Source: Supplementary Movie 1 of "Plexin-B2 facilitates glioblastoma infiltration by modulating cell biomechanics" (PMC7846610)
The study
The authors use patient-derived human glioblastoma stem cell (GSC) lines, remove or overexpress the guidance receptor Plexin-B2, and test what it does in tumour cell invasion, adhesion, migration and cell mechanics.

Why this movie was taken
It is part of the live-imaging tests of cell locomotion, here in the line SD2 on laminin-coated glass-bottom dishes. Three panels are shown side by side: left, control (SD2 Ctrl); middle, Plexin-B2 knockout by CRISPR/Cas9 (SD2 PB2-KO); right, forced Plexin-B2 overexpression (SD2 PB2-OE). Blue is Hoechst 33342, which labels nuclei; cell bodies and borders are not shown. Thin coloured lines, with small labels, are software tracks of selected individual nuclei; their colours mark tracks, not a stain. Frames were taken every 3 min for 90 min, and the printed clock runs from 00:00 to 01:30 (hh:mm). Some movie frames are repeats. Scale bar 50 µm in each panel.

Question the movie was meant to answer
Does changing the level of Plexin-B2 alter how SD2 cells move over 90 min, as judged from their nuclei, and if so how?

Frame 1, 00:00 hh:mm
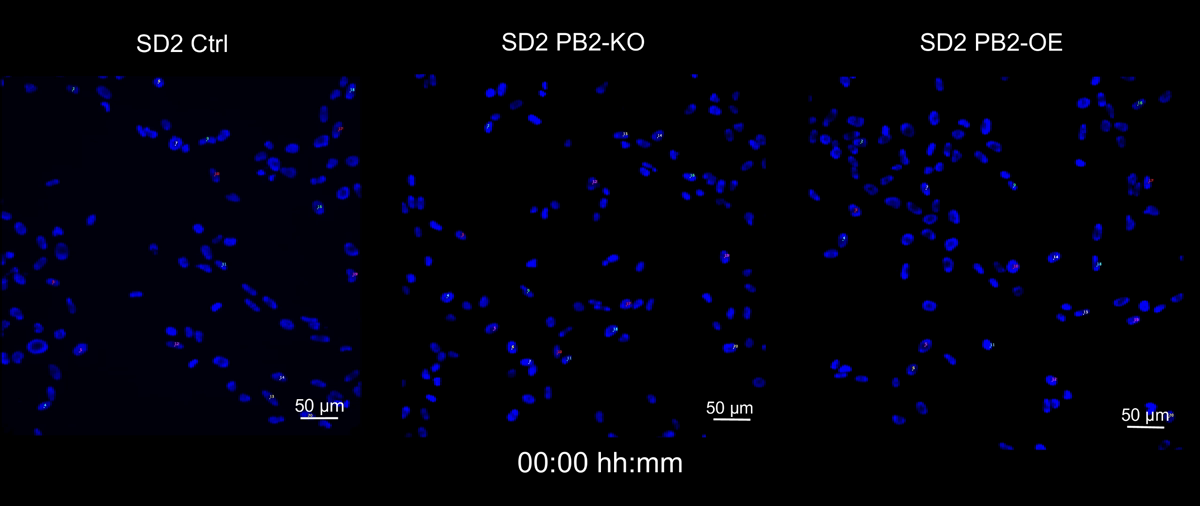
Patient-derived glioblastoma stem cells of the SD2 line sit on laminin, which such cells typically grip through integrins. To crawl, a cell pushes out actin-based protrusions, anchors them, contracts with myosin and releases its rear, and the nucleus is hauled along as bulky cargo. Plexin-B2 is a semaphorin receptor; from other work, its intracellular domain restrains Rap-family GTPases (PMC8517024) and can recruit RhoA activators, so it could tune both adhesion and contractility. Removing it or forcing its expression therefore tests whether its level sets how fast, how far or how straight cells travel. Both changes could impair movement, if crawling needs an intermediate balance of grip and contraction, or loss could release a brake.

At the start, all three populations are sparse and attached, with Hoechst-labelled nuclei lying singly, in short files or in loose groups separated by open laminin, so many cells have room to move. Most nuclei are smooth ovals, some clearly elongated, as expected in spread or stretched interphase cells; a few are rounder. Elongation does not differ clearly between genotypes, but size does: cells without Plexin-B2 have smaller nuclei, about 15 µm long against nearly 18 µm in controls and overexpressors, with about 30% less area. They may be flattened less by weaker spreading or tension, or differ in DNA content. The tracks have no length yet, so motility cannot be judged, and because cell bodies are unlabelled, later nuclear displacement will report net transport of the cell, not its protrusions or contacts.

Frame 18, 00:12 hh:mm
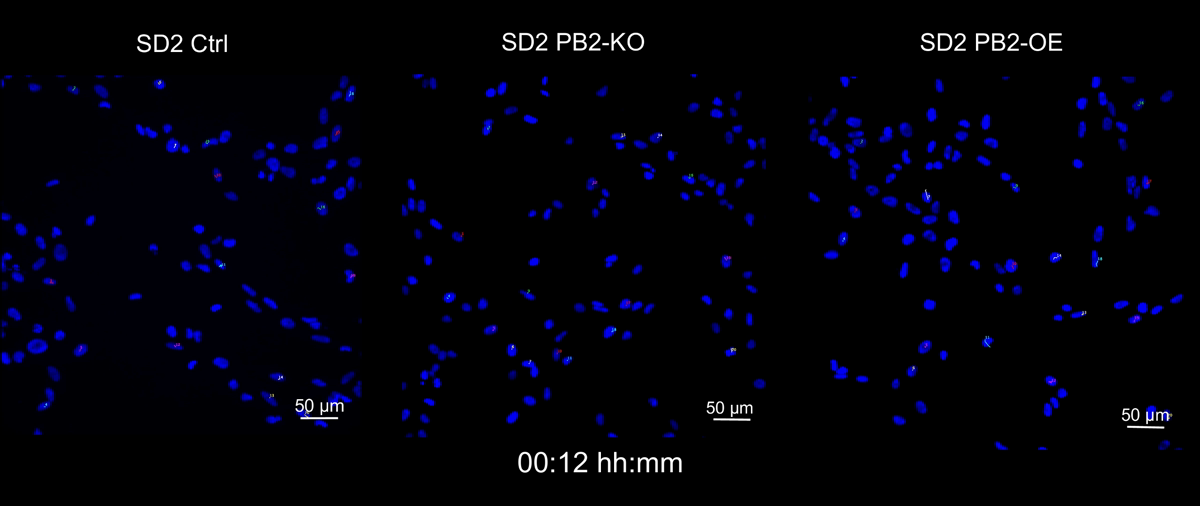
Over these first 12 minutes the cells in all three populations move their nuclei only slightly: most shift by less than one nuclear length, typically about 2 µm, and the files and loose groups keep their arrangement. The tracked control and knockout nuclei leave short, often kinked traces, as expected if each cell's protrusions and adhesions pull in competing directions before one side wins. Nuclei in the same field shift by different amounts, so cells move individually, but a slow shared drift of up to 2 µm contributes to the smallest shifts.

A few Plexin-B2-overexpressing cells have gone further, including one in the dense upper group whose nucleus has advanced by roughly half to one nuclear length, leaving a visible trail. Cells without Plexin-B2 also include movers that carry no track, such as a single cell near the top that has covered about 8 µm toward a neighbouring pair, so the receptor is not required for the nucleus to be moved. Shifts above 5 µm are rarest in controls. High Plexin-B2 might speed adhesion turnover or rear contraction, but a few early movers in one field per genotype could equally reflect cell-to-cell variation. No genotype effect on speed or persistence is established yet.

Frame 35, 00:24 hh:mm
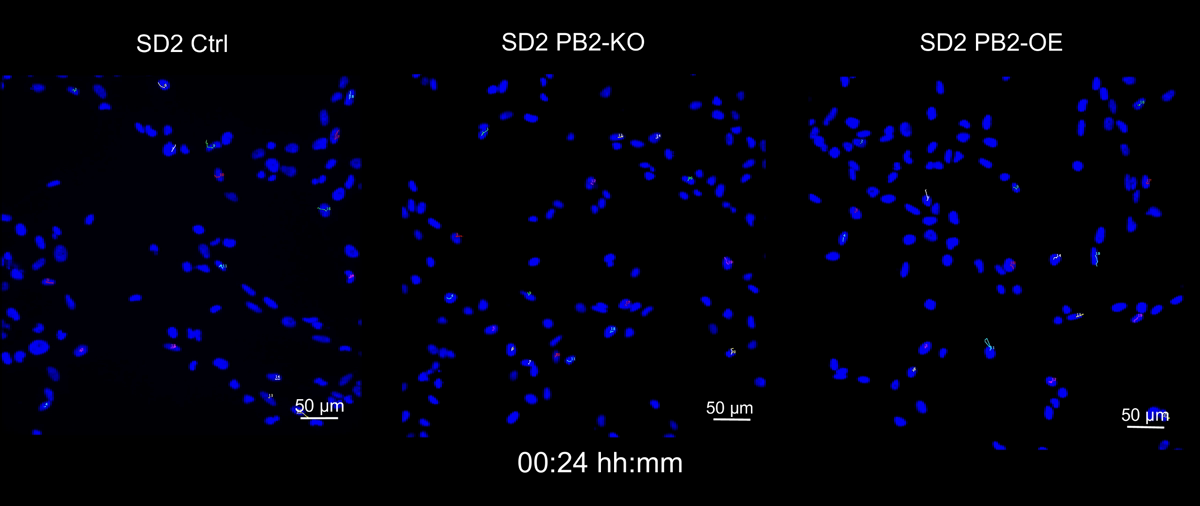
The cells are still mostly jostling in place, but some now separate into movers and near-stationary neighbours. Several control cells have carried their nuclei far enough to lengthen their trails, including two along the upper file and one in the upper group. Most tracked knockout nuclei stay within short, compact traces, yet this does not show weaker transport without Plexin-B2. Untracked knockout cells are moving: the single cell near the top gains another 9 µm or so toward the pair below it, and a small cell leaves the loose trio in the middle, gaining about 8 µm. Counting all nuclei that can be followed, knockout cells shift slightly more than controls in this interval, about 2.8 against 1.8 µm on average.

The overexpressing cells argue against a simple speed boost. The early mover in the dense upper group has nearly stalled, gaining only a small fraction of a nuclear length. An isolated cell below that group has turned back on its path, drawing a hairpin, and its nucleus has then advanced close to one nuclear length. Its front and rear probably switched, perhaps as contractility or adhesion shifted along the cell, though the unlabelled body hides this. High Plexin-B2 therefore does not guarantee sustained, straight movement.

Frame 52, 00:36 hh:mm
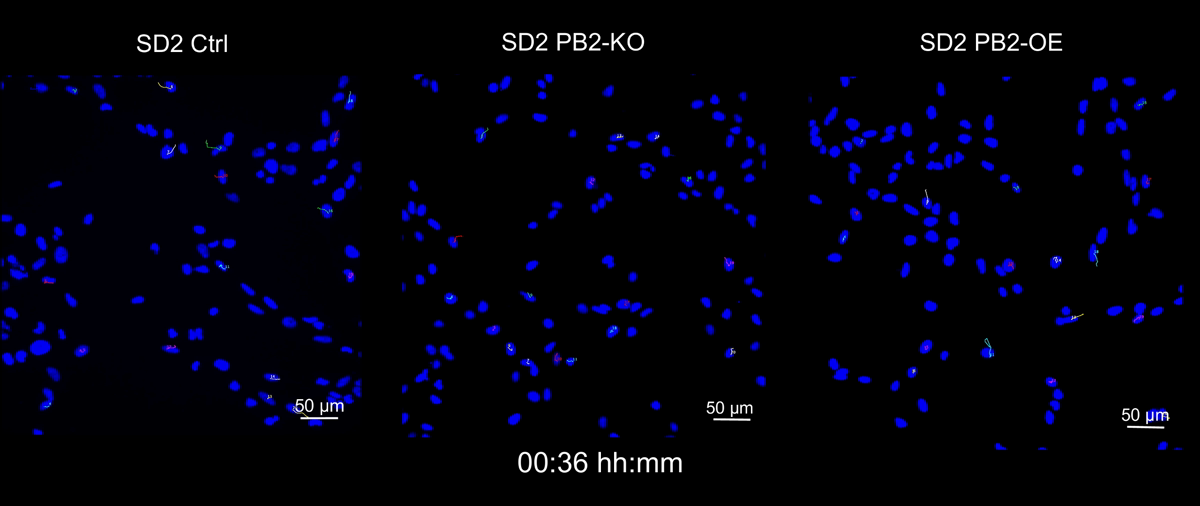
Movement remains intermittent: different cells take over as movers while others pause, which suggests bouts of traction and release rather than steady crawling. In controls, an upper-file cell and a cell at the top edge each carry their nucleus forward by roughly half a nuclear length, continuing earlier progress.

Knockout cells also make directed progress. At the edge of the loose left-hand group, one nucleus that had moved outward turns and advances along the new heading in small successive steps. Untracked cells do more: an elongated nucleus near the lower cluster slides about 11 µm along its own long axis, and the cell that left the middle trio keeps its heading for another 7 µm. Cells lacking Plexin-B2 can therefore still polarise and steer, although most of the tracked ones leave compact traces.

Among overexpressing cells, the hairpin cell has nearly stopped and the early mover creeps on, while a cell at the end of the lower file lengthens its trail by about 8 µm. Cells probably pause while adhesions turn over or polarity is reset, but nuclei alone cannot show this. Variation within each genotype still exceeds the difference between them.

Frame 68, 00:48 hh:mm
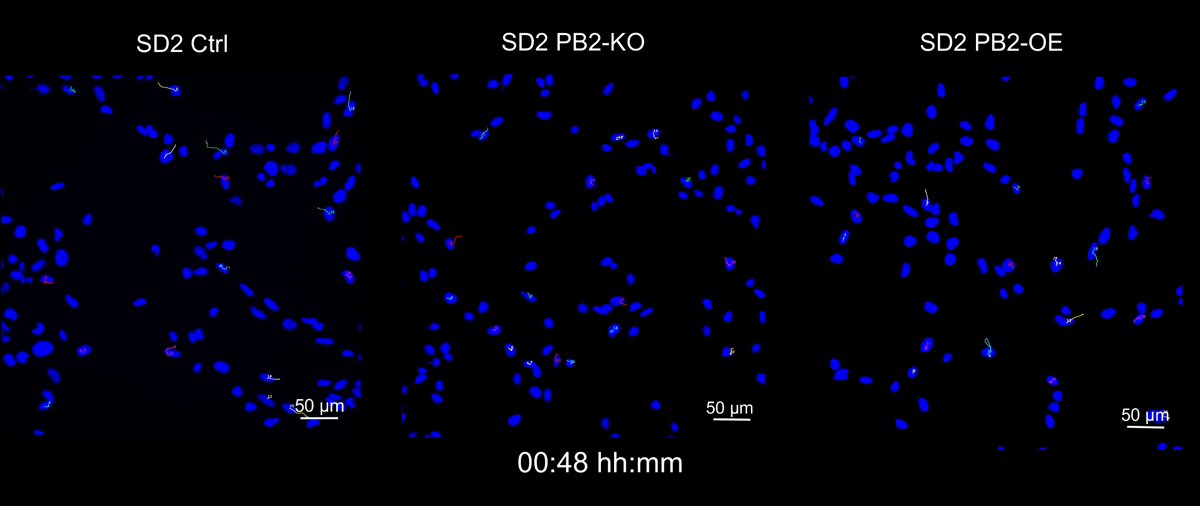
Net transport stays slow and uneven in all three populations over these 12 minutes, and most nuclei shift by well under half their length. Among controls, the top-edge cell and a few cells near the upper file extend earlier paths in roughly the same direction, as expected if polarity and traction stay aligned for tens of minutes. The knockout cell that turned at the edge of the left-hand group keeps its new heading, and the untracked cell leaving the middle trio has held one course since before 00:24, so cells without Plexin-B2 can hold a direction. Just below the left-hand group, two untracked knockout cells have come together side by side.

Overexpressing cells still form a mixed population. The cell at the end of the lower file moves on by about 8 µm, an untracked cell behind it covers as much, and an untracked cell at the right gains about 11 µm toward a row of neighbours, while an isolated cell winds back over its own path with little net gain. In the upper group, two untracked neighbours go from side by side to nearly end to end, one sliding past the other. They probably slip past each other while still gripping laminin, so high Plexin-B2 does not lock neighbours in place. Across all nuclei, knockout cells have gone slightly farther from their starting points than the other two, but with wide overlap.

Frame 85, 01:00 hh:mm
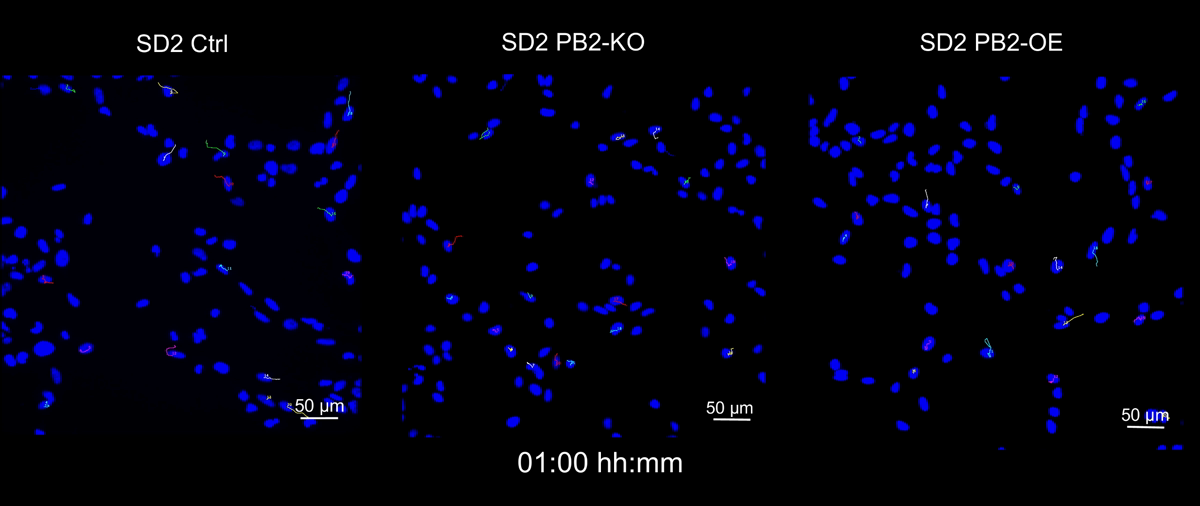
Control cells are no more locked into a direction than overexpressors. The top-edge cell, until now among the most persistent controls, stops and then backs up steadily from about 00:54, retracing about half a nuclear length so its trail folds over itself. Its dominant protrusion probably lost grip or its rear became the new front, although elastic recoil after an adhesion released could also pull the nucleus back. This weakens the 00:48 reading that its polarity was stably aligned. A nearby control near the upper file still creeps along its old heading, while the one beside it has stalled.

Among knockout cells, the one that turned at the edge of the left-hand group gains little, and most tracked neighbours stay compact. An untracked isolated cell above that group shifts by over half a nuclear length, and near the top the single cell that has been approaching a pair since the start reaches it and makes nuclear contact, while one of the pair has slipped round to the far side. Cells lacking Plexin-B2 thus still haul their nuclei and rearrange with neighbours. Many overexpressors pause, including the hairpin cell, but an untracked cell in the lower file covers about 11 µm. Control tracks include several of the longer paths, yet about a fifth of knockout nuclei shift more than 5 µm in this interval, twice the share in the other two populations, so the drawn tracks do not represent their fields well.

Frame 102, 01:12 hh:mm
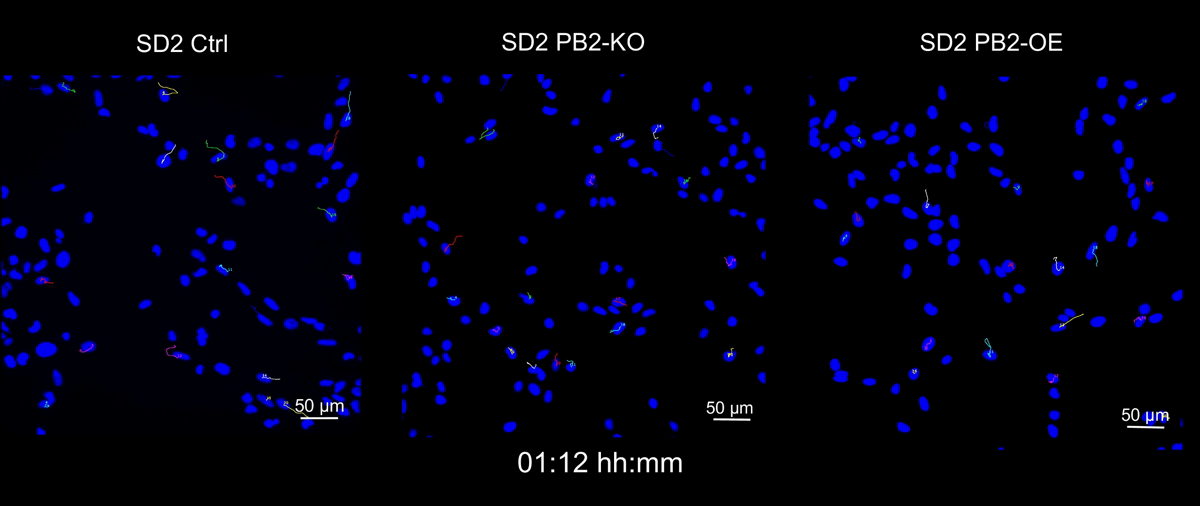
The clearest traveller is now a cell without Plexin-B2. The untracked, isolated knockout cell above the left-hand group carries its nucleus away from that group in even steps, covering nearly one nuclear length. Such steady transport needs a stable front and coordinated rear release, so loss of the receptor does not abolish persistence. The cell that left the middle trio likewise continues on its old course. Neither is tracked, so the tracked subset misses active knockout cells.

In the knockout trio near the top, the tracked cell reversed earlier and now extends its return path by roughly a third of a nuclear length. The cell at the edge of the left-hand group only creeps onward, and most tracked knockout neighbours remain confined.

Two controls at the right edge each advance by about a third of a nuclear length, while a nearby one jitters in place. Overexpressors largely hold position, with two lower-file cells still gaining about 7 µm each, probably because adhesion or balanced contraction opposes net movement, though nuclei cannot distinguish these. When all nuclei that can be followed are counted, knockout cells move most in this interval, with a median near 2.8 µm against about 1.6 in controls and 1.3 in overexpressors. This is the reverse of what the drawn tracks suggest, and it comes from one field per genotype.

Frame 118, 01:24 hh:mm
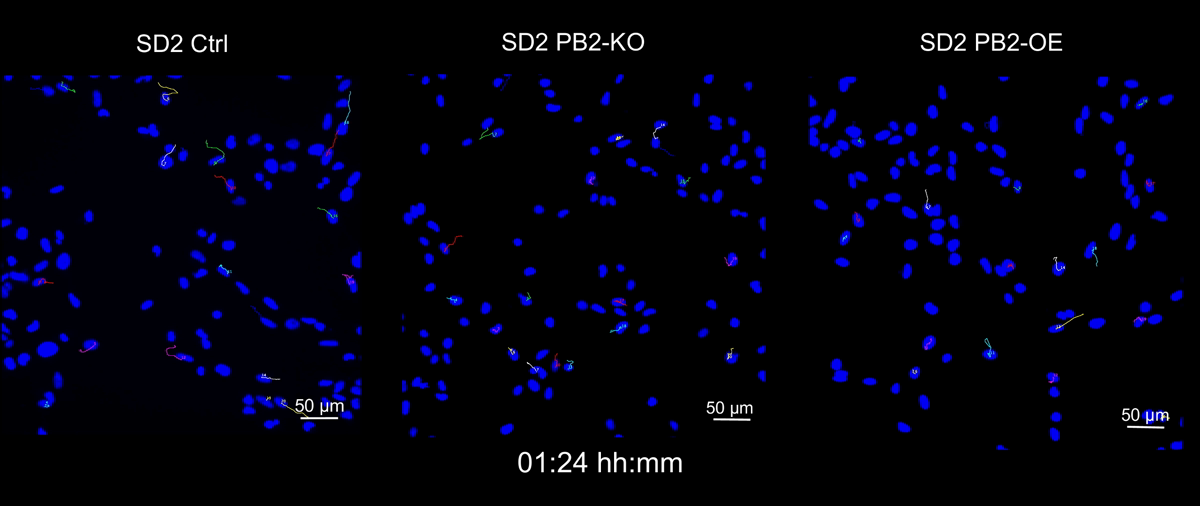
Cells without Plexin-B2 remain capable of fast, directed transport. The untracked, isolated knockout cell keeps its heading and hauls its nucleus about another nuclear length away from the left-hand group, in even steps. With the previous interval that is over 20 minutes of sustained polarity. A second untracked knockout cell, at the top edge, covers about one nuclear length, mostly between 01:15 and 01:21, so bursts of traction also persist.

In the left-hand group, two untracked neighbours move in opposite directions and open a wider gap between them; drift cannot explain this, so they probably pull independently on laminin. The tracked trio cell slides about half a nuclear length out from beside its neighbour, while the edge cell that turned earlier has stalled.

One right-edge control advances roughly half a nuclear length, and overexpressors still mostly hold position. Knockout motility is thus better than its compact tracks suggest, but this does not establish a genotype ranking.

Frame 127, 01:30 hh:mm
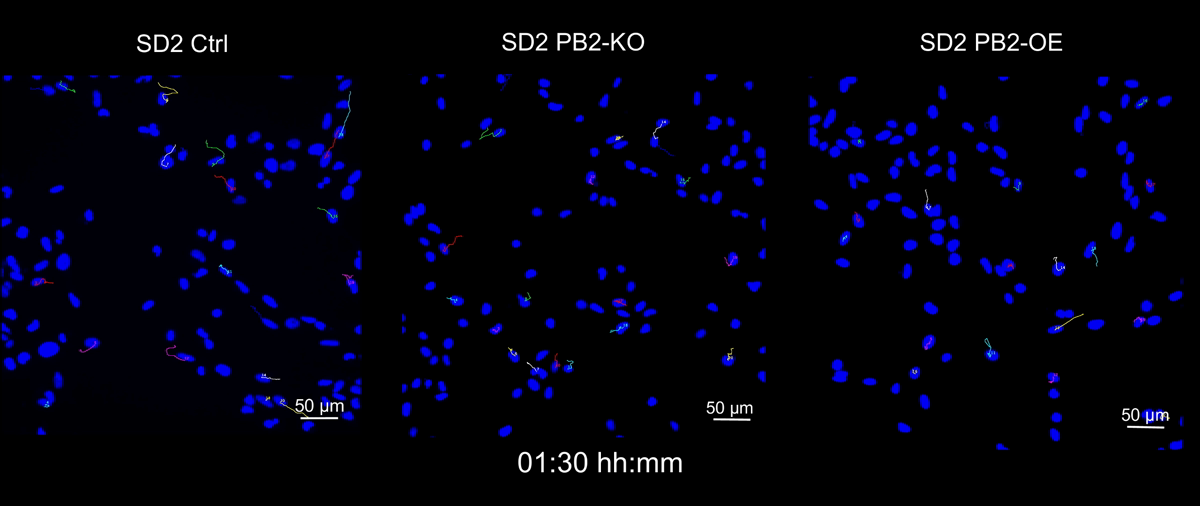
The cells end the recording still moving in uneven bouts. One right-edge control carries its nucleus about another third of a nuclear length along its heading. Its path is now roughly 50 µm and fairly straight, so this cell's front and rear stayed largely aligned. The untracked isolated knockout cell also advances about a third of a nuclear length, extending its sustained run, while the knockout trio cell that slid out has nearly stopped. Overexpressors barely shift, including the hairpin and lower-file cells.

Over 90 minutes, long trails are more common among tracked controls, whereas most tracked knockout and overexpressing cells stay compact. The rest of the cells tell a different story. With the slow drift shared by all fields removed, nuclei lie a median of about 9 µm from their starting points in controls, 14 µm in knockouts and 10 µm in overexpressors, and about a third of knockout nuclei, but only about a sixth to a fifth of the others, have gone beyond 20 µm. Straightness does not differ. Tracked controls are therefore faster than their population and tracked knockouts slower. In this field, loss of Plexin-B2 does not slow the cells and may release a brake, as reported in macrophages lacking it (PMC3179467); with one field each, local crowding or chance could also explain it. Plexin-B2 is clearly not essential for movement.

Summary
SD2 glioblastoma stem cells on laminin probably crawl by gripping it through integrins, pulling with actomyosin and releasing their rear, with the nucleus carried as cargo. Plexin-B2 may tune grip and contraction through Rap and Rho signalling (Rap control shown in PMC8517024), but the movie shows only nuclear transport.

From 00:00 to 00:12, most nuclei in all three populations barely shifted. By 00:24, movers and near-stationary neighbours had separated, and one overexpressing cell had drawn a hairpin. Movement then came in bouts. A knockout cell at the edge of the left-hand group turned and held a new heading from 00:36 to 00:48, an untracked knockout cell left the middle trio and kept one course to the end, and two overexpressing cells in the lower file each built a path of over 40 µm. A control at the top edge backed up around 01:00. An isolated, untracked knockout cell travelled steadily in the last half hour, while most overexpressing cells held position. By 01:30, one right-edge control had a fairly straight path of roughly 50 µm. All three fields share a slow drift of about 5 µm in the same direction, too small to explain these long paths but similar to many compact ones.

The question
The movie answers partly, and the drawn tracks mislead. Cells move at every Plexin-B2 level, so the receptor is not essential for locomotion. Among tracked cells, controls end farthest from their start (median about 18 µm, against 10 in knockout and 9 in overexpressing cells), which by itself suggests that both loss and excess reduce displacement. But when about 80 nuclei per field are followed and the drift is removed, the order changes: about 9 µm in controls, 14 in knockouts and 10 in overexpressors, with no difference in straightness. Knockout cells move most throughout much of the recording, and overexpressors begin a little faster than controls and slow slightly later. So this field does not support slower movement after loss of Plexin-B2, nor an intermediate optimum. A brake role is possible, as in macrophages lacking it (PMC3179467), whereas in other glioma cells activating Plexin-B2 promoted invasive migration (PMC4466685). The matching movie of a second line, SD3, does not repeat the pattern: knockouts resemble controls and overexpressors go farthest, though only about half the nuclei could be followed. One field per condition cannot settle the effect; replicate fields with every nucleus tracked are needed, and mechanism cannot be read from nuclei.

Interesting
1. Knockout nuclei are about 30% smaller in area than control or overexpressing nuclei throughout. They may be flattened less by weaker spreading or tension, or carry less DNA. The size difference is clear here, its cause is not. Measure nuclear height, DNA content and cell spread area.

2. Four overexpressing cells in the lower part of their field go from a loose cluster at 00:00 to a nearly straight single file by 01:12, still present at 01:30, and a second row assembles at the right. They may be linked by contacts or following a shared path. The rearrangement is clear, its cause and genotype dependence are not. Image membranes, cadherin and laminin, and score alignment in all genotypes.

3. Cells reverse in different genotypes, including the overexpressing hairpin cell and the top-edge control. Either polarity switches or the nucleus recoils when an adhesion releases. Reversal is certain, the mechanism is not. Image actin, myosin and paxillin with traction forces, then inhibit myosin.

4. At the left edge of the control and knockout fields, small DNA-stained pieces keep changing shape and shuttling around neighbouring nuclei for over an hour. They could be a dying cell's fragments or a lobed nucleus being squeezed. Image membranes with a caspase reporter.

5. Nuclei look dimmer and more textured at 00:00, then brighter and more uniform, levelling off after about 00:36 in all panels. Hoechst was probably still entering, though display scaling could contribute. In other cells, 57 nM Hoechst already slowed proliferation over days (PMC11468280), so dye plus illumination might affect motility here. Compare with low-light imaging of a fluorescent histone, without Hoechst.

